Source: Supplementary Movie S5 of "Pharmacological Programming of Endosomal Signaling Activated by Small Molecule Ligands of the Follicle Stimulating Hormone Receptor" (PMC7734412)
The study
The authors treat HEK 293 cells expressing human FSHR with the hormone FSH or with low molecular weight FSHR compounds (B3, T1, T2), and examine receptor internalization, return to the plasma membrane and cAMP signaling.

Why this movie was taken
It belongs to a set comparing receptor exocytic events after vehicle or different ligands. Here the ligand is probably T2, a thiazolidinone, at 10 µM for 5 min. FSHR carries N-terminal Super Ecliptic Phluorin (SEP), a pH-sensitive GFP variant, shown in grey. Imaging is live TIRF microscopy, which shows only the part of the cell near the coverslip. Single panel, 37°C. Methods state 1 min at 10 frames per second; the printed clock runs from 0 to 59 s. The file has 600 frames. No scale bar is visible.

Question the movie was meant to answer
How often, if at all, do FSHR exocytic events occur at the plasma membrane with this ligand?

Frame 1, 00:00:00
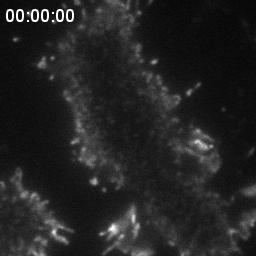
These HEK 293 cells carry human FSHR, a G protein-coupled receptor that normally binds FSH outside the cell and couples to Gs to raise cAMP. In other work, activated FSHR is internalized largely into very early endosomes, from which much of it recycles to the plasma membrane. SEP sits on the receptor's extracellular N-terminus, so it shines at the neutral pH outside and is quenched in acidic vesicle lumens. When a vesicle fuses, its receptors meet neutral medium and should appear as a sudden spot, which then fades as they diffuse into the membrane. The experiment asks how often this happens after about 5 min of what is probably T2.

At the start, the cells already hold receptor on their surface. SEP-FSHR outlines the basal membrane most clearly along the cell margins and in thin, filopodium-like protrusions or retraction fibres, while the central cell's middle is dim, probably because membrane there lies farther from the coverslip. The brightest streaks at the edges may be folded or overlapping membrane, and the isolated puncta beside the cell are probably adherent membrane fragments or fibre tips. One frame cannot show whether any spot is a fusion event; only abrupt appearance and decay would.

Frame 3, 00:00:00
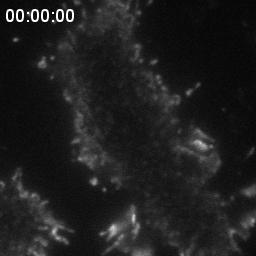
The cells show no convincing receptor delivery in this fraction of a second. No spot appears abruptly and then spreads into the membrane, as a fusing vesicle carrying SEP-FSHR should. Faint puncta flicker within the central cell's margins, but they are no stronger than the frame-to-frame changes around them, so I would not count them as exocytosis.

The surface receptor dims slightly on several separate cells and on the small detached puncta. Endocytosis would hardly act this fast or reach detached membrane, so bleaching of the exposed SEP at the start of illumination is the likelier cause, with some of the lost fine texture due to video compression.

The protrusions and bright edge folds stay in place, as do the puncta beside the cells, which fits attached membrane better than newly fused vesicles. This interval is far too short to estimate how often events occur.

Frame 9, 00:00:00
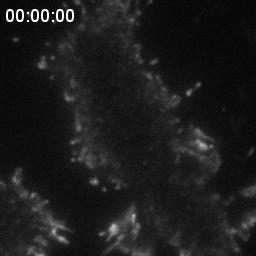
The central cell still delivers no receptor that I can identify as a fusion event. Small SEP-FSHR spots become more distinct along its lower-left margin, but they emerge gradually where membrane was already labelled, and they persist. A fusing vesicle should instead flare within a frame or two as its lumen neutralizes, then fade as its receptors spread.

The cell margin is probably what is changing. Surface receptor along both flanks looks less continuous and breaks into beads and short stubs, while the neighbouring cell's finger-like protrusions remain attached and shift only in fine shape. Small, actin-driven movements of folds or filopodia toward and away from the coverslip could do this, since TIRF brightness falls steeply with distance, though compression may sharpen or erase some of this detail.

The diffuse surface signal dims a little further, which still fits bleaching of exposed SEP; receptor internalization cannot be read from so slight a loss. With under a second more observed, the absence of events says little about their rate with the ligand.

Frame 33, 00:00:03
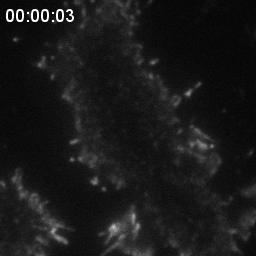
The cells remain without a recognizable fusion event over these three seconds. The small stub and neighbouring spot on the central cell's lower-left margin stay in place, with the stub only wavering in brightness. Receptors freed from a fused vesicle would usually spread within a second or so, so this persistence supports short protrusions or membrane tips. A very brief flash could still have been missed.

The cell edges keep remodelling slightly. Along the neighbouring cell's margin and the central cell's right flank, SEP-FSHR marks small loops that change shape within already labelled membrane, probably folds or ruffles driven by actin, while the longer finger-like protrusions stay anchored.

Diffuse surface receptor fades a little more, but several compact puncta hold their signal. Bleaching alone should dim both alike, so membrane shifting away from the coverslip, or compression removing faint texture, may contribute. Receptor internalization is possible but not shown, since no endocytic structures can be followed.

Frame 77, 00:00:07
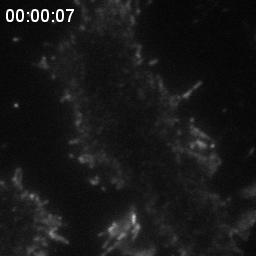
The central cell makes its first plausible receptor delivery here. At about 5.4 s a compact SEP-FSHR spot flashes inside its upper footprint, on membrane that was dim just before. Within 0.1–0.2 s the spot collapses and a faint haze appears around it, lasting about half a second. That fits one vesicle opening and its receptors spreading. The event is weak, and a second faint spot appears beside it at 5.7–5.8 s, so I call it probable.

A more conspicuous spot on bare glass, left of the central cell, is a poorer candidate. It brightens over one to two seconds from about 6 s, stays compact and lies beyond visible membrane. It is probably a shed, receptor-bearing fragment settling into the TIRF field, or the tip of an otherwise unseen protrusion.

The cell edges remodel too. The lower-left neighbour loses a thin finger between about 5 and 6 s, so not all protrusions stay anchored as they had until now; it either retracted or lifted off the glass. On the central cell's right flank the small membrane loop wavers but stays open, while the adjacent protrusion looks more continuous. Actin-driven folding probably underlies these changes. The stub and spots at the lower-left margin persist but dim, consistent with bleaching or slight lifting.

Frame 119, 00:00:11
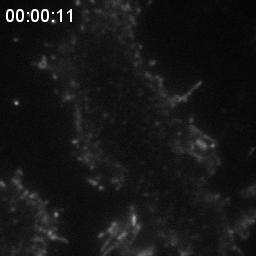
The central cell probably delivers receptor at about 9.2 s, inside its mid footprint. A compact SEP-FSHR spot brightens within about 0.3 s, turns into a wider, dimmer patch over the next few frames and is almost gone a second later. Signal around the spot rises as its centre falls, as expected when a vesicle opens and its receptors diffuse into the membrane. Bursts of the related LH receptor average about 1.5 s [PMC5732320], so the timing fits. The spot is modest and a faint precursor precedes it, so I call it probable.

The lower-left neighbour's spot behaves differently. It becomes distinct at the margin by about 9 s, then stays and sharpens through 11 s, shifting slightly, where a faint projection already lay. No halo spreads, so a protrusion tip or small fold pressing closer to the glass is likelier. A persistent fusion is a weaker explanation; other receptors showed that mode in mature neurons but not in heterologous cells [PMC4217495].

Along the central cell's lower left, a short stub condenses into a spot, and on the right flank the long protrusion joins a ridge of edge membrane. Actin-driven folding probably explains these changes. The spot on bare glass has persisted without spreading, favouring a loosely held fragment over fusion.

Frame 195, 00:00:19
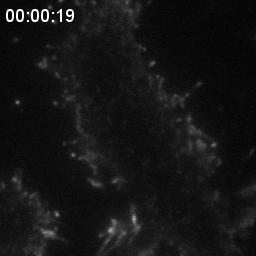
The cells show no convincing receptor delivery in this interval. The sharpest candidate is a brief SEP-FSHR flash inside the central cell's upper footprint at about 14.4 s: it appears within a frame or two and is gone in half a second. No halo can be measured around it, so a vesicle opening and a small fold touching the glass both remain possible. A new compact spot just outside the lower-left margin is a poorer candidate. It is already faint at 15 s and builds over about four seconds, whereas fusion would peak almost at once, so a protrusion tip moving down is likelier. The lower-left neighbour's spot has now lasted about ten seconds without spreading, which further weakens the case for full fusion there.

The margins keep reshaping. At the central cell's lower end, the stub and its adjoining spot merge into one short ridge by about 15 s and stay that way. Just above, a spot gives way to a faint outward finger by 19 s. On the right flank, the long protrusion fades along its shaft but keeps its tip, so it has probably partly lifted off the glass rather than retracted. Actin-driven movement of surface membrane probably explains these changes; receptor recycling need not be involved.

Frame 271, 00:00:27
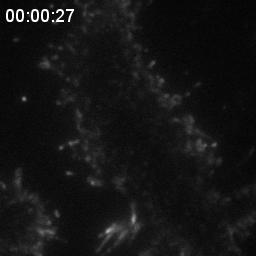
The cells again deliver no receptor that I would count as fusion. A new SEP-FSHR spot does appear beyond the central cell's lower-left margin, but it is barely visible at 20–23 s, brightens by 24 s and then elongates in place. That slow rise fits a thin protrusion touching down. Just above, the spot that arose at 15–19 s fades almost completely without a halo, as a tip lifting away would, while the nearby finger gains signal at its tip and base.

Beside the lower ridge, a bright patch turns diffuse within about a second, which resembles receptors spreading. Its onset lies before this interval, however, and a faint patch reforms there by 24–27 s, so moving membrane is likelier.

The spot on bare glass moves steadily toward the central cell. That weakens the loose-fragment reading: an unseen fibre may be retracting, though drift remains possible. The lower neighbour's fingers also realign, probably through actin remodelling.

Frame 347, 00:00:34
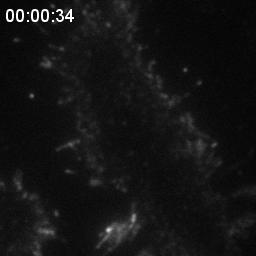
The cells deliver receptor at about 28.9 s, the first event in this movie I would count. In the dim basal membrane below the central cell's middle, just beyond the bright neighbour's fingers, a SEP-FSHR spot appears and peaks within about 0.3 s. As its centre fades over the next half second, a halo widens around it, and both are nearly gone about a second after onset. That is how receptors should look when a vesicle opens to neutral medium and empties into the membrane. The frames do not show whether they were recycled or newly made.

A compact spot inside the central cell's upper footprint is different: it builds over about a second from 29–30 s and still holds at 34 s without spreading. A small fold touching the glass, or an immobile receptor cluster, fits better. The lower ridge flares at about 32 s and dims by 34 s, but it was already labelled.

Along the lower-left margin, the finger's base and tip join into one straight shaft by 32 s, which supports a single filopodium-like protrusion lowering onto the glass. The right-flank loop partly fills and reopens. A second spot brightens on bare glass over about two seconds and persists, resembling a membrane fragment or tip; the first keeps moving toward the cell, so fibre retraction and drift both remain open.

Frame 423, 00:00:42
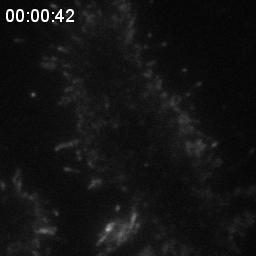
The cells deliver no receptor that I would count as fusion in this interval. The spot inside the central cell's upper footprint, which had held for several seconds, dims over about 35–36 s and is gone, with no widening halo. Fading without spread suits a small fold lifting off the glass, or a receptor cluster leaving the TIRF field or being taken in, better than a vesicle emptying into the membrane.

The bright neighbour below produces a new SEP-FSHR spot just beyond its upper edge. The spot is faint at 38 s, strengthens until about 40 s and persists at 42 s without spreading, which suits a protrusion tip approaching the coverslip better than fusion.

Other spots now look more like protrusions too. The one beside the central cell's lower-left margin gains a faint tail pointing back to the cell, and one beyond the right flank stretches into a short streak aimed at the margin. These shapes favour filopodia or retraction fibres lying partly outside the TIRF field over shed fragments there. More puncta appear beyond the upper right margin, while the lower ridge tilts, probably through continued actin-driven remodelling.

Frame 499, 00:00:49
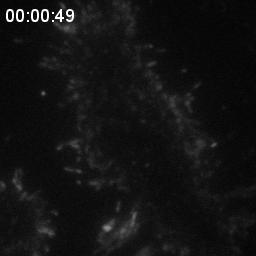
The central cell probably delivers receptor near 46 s, inside its mid footprint. A SEP-FSHR spot switches on within a single frame, directly beside a small spot already present since about 42 s. It stays bright for about half a second and then vanishes while a faint halo lasts about another second. This looks like one vesicle opening, but the older spot next to it brightens too and blurs the picture, so I call it probable. The older spot outlasts the flash and then weakens; it may be a receptor cluster or a membrane fold.

By 48 s a broad patch brightens at the central cell's upper left margin and remains at 49 s. It spans much more membrane than a single vesicle's point of fusion, so a ruffle or fold pressing onto the glass is likelier.

Several puncta now show themselves as protrusions. The tailed spot at the lower-left margin becomes a thin shaft, and the one above the bright neighbour lengthens into a streak. The larger finger bends and breaks near its middle, while the lower ridge broadens along the margin, probably by actin-driven remodelling. The spot on bare glass dims, then brightens at 49 s as it nears the cell, probably moving vertically in the TIRF field. With no visible shaft, a drifting fragment remains possible.

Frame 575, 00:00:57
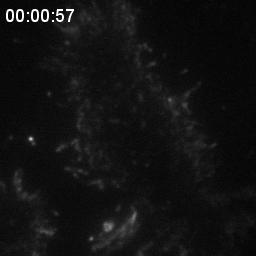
The central cell delivers receptor at about 51.7 s, the clearest fusion of the movie. Well inside its footprint, away from protrusions, a SEP-FSHR spot peaks within about 0.2 s of its first faint trace. It loses more than half its brightness in the next 0.1–0.2 s, and a diffuse patch around the site lingers for roughly a second. The speed and spread fit a vesicle opening and releasing its receptors. A weaker flash at about 53 s, lower in the same cell, also widens briefly but stays uncertain.

A brighter new spot lies on bare glass between the central cell and its lower-left neighbour, but it is not fusion. It is faint before 53 s, brightens steadily to 57 s, creeps along the glass and gains a small companion, as a membrane fragment or unseen fibre tip settling into the TIRF field would.

The central cell's upper-left patch fades, as a ruffle lifting away could, and a small spot just below it persists from about 52 s without spreading. On the right flank, the protrusion reconnects into a continuous shaft, supporting vertical movement rather than loss. The bright neighbour's compact spot rounds into a broader patch over seconds, so a fold flattening probably explains it.

Receptor therefore still reaches the surface in this cell, but seldom.

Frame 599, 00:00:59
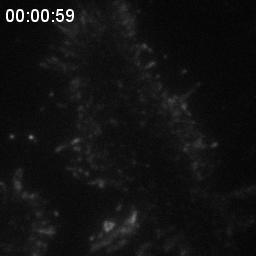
The cells finish the minute without another receptor delivery I would count. The nearest candidate is a compact SEP-FSHR spot at the base of the central cell's right-flank protrusion, which blurs into a wider patch by 59 s. It weakens and sharpens again before that, so membrane shifting within the TIRF field explains it better than receptors spreading after fusion.

On bare glass, a faint spot left of the recent bright one gains signal over about two seconds, while the bright one dims and its companion nearly fades. These opposite changes suggest fragments or fibre tips moving vertically, rather than a shared focus change.

The lower-left finger stays in place as its signal shifts from tip toward base, and the stub on the lower right flank rounds into a brighter tip, probably through small actin-driven movements.

Across the minute, surface receptor mostly remodels with the membrane, while exocytosis is rare: two clear fusions, near 29 and 52 s, and three probable ones, near 5, 9 and 46 s. Whether the ligand, probably T2, sets this low rate needs matched vehicle and FSH cells.

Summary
HEK 293 cells hold human FSHR at their surface, internalize it after activation and, in other work, recycle it from very early endosomes. SEP on the receptor's extracellular end is quenched in acidic vesicles, so fusion should make a sudden spot that fades as receptors spread. At 0 s, SEP-FSHR already marks the cell margins and thin protrusions. Diffuse surface signal falls by roughly half over the minute, fastest in the first two seconds, probably mainly through bleaching, although internalization or membrane lifting could contribute.

The cells mostly rearrange this labelled membrane. The central cell's right-flank protrusion is continuous at 11 s, mainly a tip from 23 to 42 s, and regains its shaft by 56 s. A lower-left finger emerges at 19 s and forms a shaft by 32–42 s. Actin probably drives such changes. Spots on bare glass appear from about 6, 27 and 53 s. Against this, a few receptor deliveries occur inside the cell footprints.

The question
The movie answers partly: FSHR exocytosis happens, but rarely. I count two clear events in about one minute, at 28.9 and 51.7 s, each peaking within 0.2–0.3 s and widening as it fades over about a second. Three more, at about 5.4, 9.2 and 46 s, are probable, being weaker or beside another spot. Bursts of the related LH receptor average about 1.5 s [PMC5732320]. Other new spots rise over seconds (15–19, 29–31, 38–40, 53–57 s), often on protrusions or beyond visible membrane, and persist without spreading. The frames are all distinct at about 10 per second, so flashes as bright as the clear ones should not be missed, but dimmer ones could be. One uniform criterion that finds 4 bursts here finds about 64 and 139 in the third and fourth movies of the set, but only 2 and 18 in the first and second. Their treatments are not certain and cell area and brightness differ, so this shows a low rate, not inhibition. Low exocytosis fits weak recycling, but also little prior internalization.

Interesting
First, the few deliveries are small and lie inside the footprints, not at the protrusions. They could carry recycled or newly made receptor; moderate confidence that they are fusions, low in their source. LH receptor bursts did not depend on protein synthesis [PMC5732320], so cycloheximide and an endocytosis block would separate the two for FSHR.

Second, the right-flank protrusion keeps its place for a minute while its shaft fades and returns. Receptor-bearing protrusions may be anchored at their tips and flex vertically; moderate confidence. Changing the TIRF depth, alongside an actin marker and low-dose latrunculin, would test this.

Third, diffuse surface receptor fades while some folds and spots stay bright. Receptors there may be less mobile, or membrane may simply stack or move closer to the glass; low confidence in a receptor-specific effect. FRAP of SEP-FSHR beside an inert membrane marker would separate these, and a dynamin inhibitor would test whether endocytosis contributes to the loss.

